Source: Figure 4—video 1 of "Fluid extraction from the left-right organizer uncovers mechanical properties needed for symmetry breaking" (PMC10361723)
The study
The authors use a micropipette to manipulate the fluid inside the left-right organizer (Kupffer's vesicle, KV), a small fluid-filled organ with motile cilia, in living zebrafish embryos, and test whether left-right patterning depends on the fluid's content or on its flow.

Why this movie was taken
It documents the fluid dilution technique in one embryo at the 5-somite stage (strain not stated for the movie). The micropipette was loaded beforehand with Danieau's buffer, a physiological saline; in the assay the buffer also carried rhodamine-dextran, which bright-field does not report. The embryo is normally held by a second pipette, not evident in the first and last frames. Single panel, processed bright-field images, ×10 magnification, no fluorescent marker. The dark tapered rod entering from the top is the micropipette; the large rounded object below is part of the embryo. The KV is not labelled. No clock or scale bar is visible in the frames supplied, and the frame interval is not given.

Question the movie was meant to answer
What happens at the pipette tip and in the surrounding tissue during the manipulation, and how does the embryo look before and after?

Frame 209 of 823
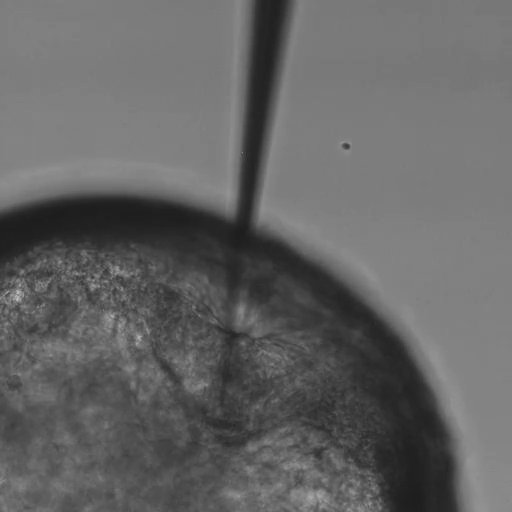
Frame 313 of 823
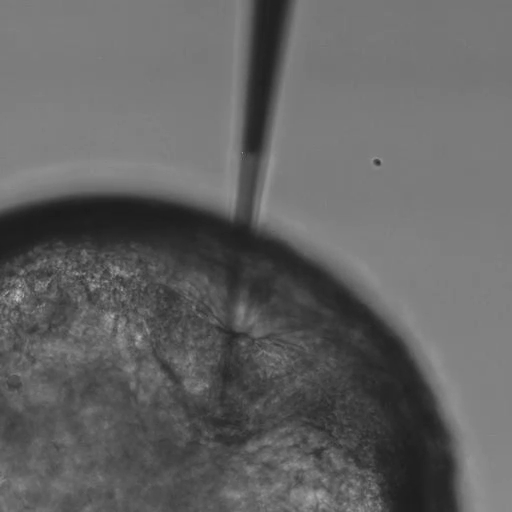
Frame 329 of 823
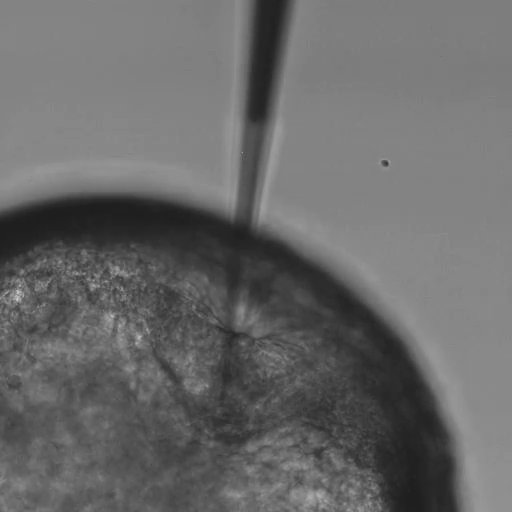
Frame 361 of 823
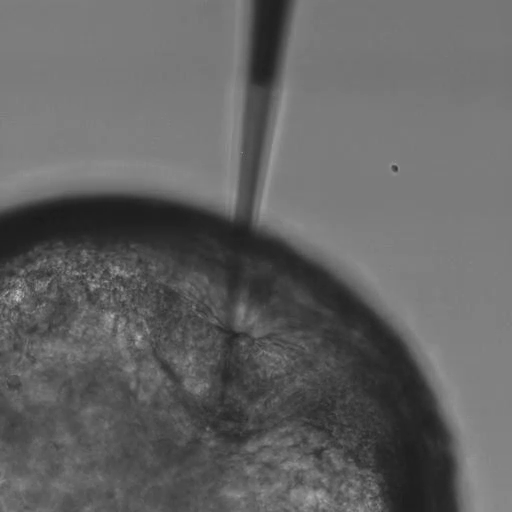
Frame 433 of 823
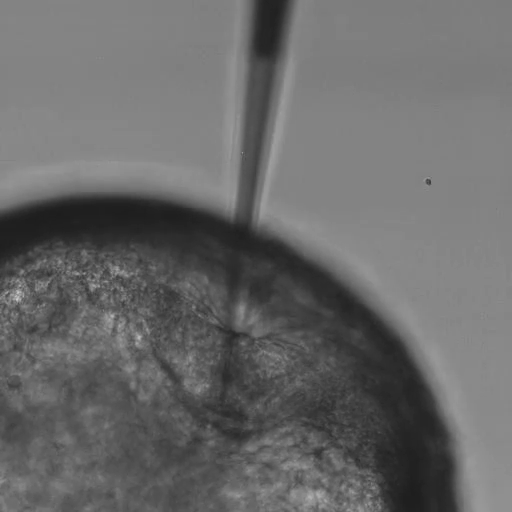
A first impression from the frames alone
Tissue at the tip deforms reversibly, with nearly the same shape at the same meniscus level on the way out and back. Seen: the boundary is drawn toward the opening, blurs, becomes two tilted bands, then returns and is crisp again by about 743. States at matched meniscus levels (361 with 541, 313 with 611) look alike, and the surface folds stay put. Inference: shape is set by the volume exchanged, with little visible lag or plastic change, as for a closed compartment with an intact lining, probably Kupffer's vesicle. Near-complete recovery after deep deflation would be a notable mechanical property of this epithelium.

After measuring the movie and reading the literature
Punctured fish organ retraces its shape when refilled
In one fish embryo, over one cycle, fluid was sucked out of what is very probably the tiny left-right organ and pushed back in, and the tissue at the needle tip passed through almost the same shapes in reverse, as expected of a nearly sealed bag whose shape follows its volume.

What cannot be tested comes first. This is one embryo and one cycle, without pressure, label or clock, and neither of the two other movies opened returns fluid. Elasticity, the cause of the return and generality therefore stay open.

A micropipette sits in a 5-somite zebrafish embryo, draws clear fluid up its shaft, pauses, and the fluid goes back. The first reader saw the tissue at the tip deform and retrace its shapes. That holds up. I converted the fluid boundary in the pipette to volume and compared it with the height of the dark bands and with an image score from 'before' to 'emptied'. The upper band moved about 12 pixels. At equal volume, out and back differed by 1.8% of range in score and 3.3-4.5% in band height. The loop area in the score was about zero for four taper assumptions, while an artificial two-frame lag would have given 0.034. The matched frames named by the reader were as alike as static tissue; crossed pairs were not. The change filled only a patch 70-80 pixels wide, and drift does not explain it.

Some measurements go the other way. Above 60% of the volume the upper band lay about 4% nearer rest on the way back, the lower band differed by 2% in the other direction, and the upper band drifted 3.5% during the pause. The largest single differences were about 8% and 11%. Between 1 and 4% of the fluid was not returned, and the upper band ended 0.46 pixels short. Fluid also began moving near frame 140, earlier than reported.

The simplest account is a nearly sealed Kupffer's vesicle emptied and refilled. The column is at most about 72 picolitres on an inferred scale, of the order of published vesicle volumes. In the 8-somite extraction movie a recognisable vesicle shrinks; in the 5-somite one the tip region changes and stays changed.

The mechanical claim goes further than the data. A sealed bag of incompressible fluid would tend to retrace its shapes against volume whatever its stiffness. What the curve supports is a good seal and little gross damage in this cycle.

The paper describes and draws the full-emptied-refilled sequence; Figure 4-figure supplement 1 shows only later flow. I found no shape-volume curve. The nearest mechanical paper, on the zebrafish otic vesicle, reports a short-term elastic, long-term viscous wall that seals after puncture. The finding is real, largely expected, and a new case of a known kind.

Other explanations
1) Adjacent tissue or yolk interface pulled by suction, not the KV wall: about 0.1. For: no label, bands of unknown identity. Against: volume match, locality, legend.
2) Focus, drift or needle movement: about 0.02. Against: four placebo regions show only weak monotonic drift (state after 1.06-1.44, against 0.05 in the ROI); folds fixed within 0.15 px.
3) Leaky compartment partly refilled by tissue or bath: about 0.08. For: 1-4% shortfall, upper-band drift in the hold. Against: image state nearly constant in the hold (0.994-1.002 up to about 480), loop in state closes.
4) Elastic recoil driving the return: not separable from operator pressure; compatible with the best explanation. In 2 of 2 extraction movies there was no prompt reopening, but there fluid was not given back.
5) Small viscous or plastic change: compatible with the 4% upper-band loop, the hold drift and the 0.46 px shortfall; not separable from image drift, residual volume or band blurring.

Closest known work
Nearest, opened: PMC6773445. Zebrafish otic vesicle loses volume on puncture, its wall thickens at once, it seals within minutes, and it is elastic on short and viscous on long time scales; pressure measured. Differs: other organ, puncture rather than controlled withdrawal and refill. Left as new: a shape-versus-volume curve out and back for KV, from one embryo, without pressure.
PMC10361723 (source, opened): same manipulation, drawn as full-empty-refilled; no wall tracking.
PMC4728361 (opened): KV volumes, used for scale.
PMC6912163 (opened): mouse blastocyst lumen repeatedly deflated by microneedle suction; outcome is cell fate.
PMC5542556 (abstract only): Claudin5a seals the KV lumen.
PMC7618325 (abstract only): lumen pressure control in chick brain.

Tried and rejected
Discarded: a third band track (x225-245) that jumped to another band and did not return (judged a tracking error, since the image there does return); TV-L1 flow amplitudes, which missed the 12 px motion; a first meniscus threshold that failed in the top rows, replaced by a step fit. Artefacts checked and rejected: repeated frames, drift, placebo regions and lag, taper choice with injected-lag positive control. Eight literature searches on KV extraction, lumen mechanics, otic puncture and blastocyst deflation.

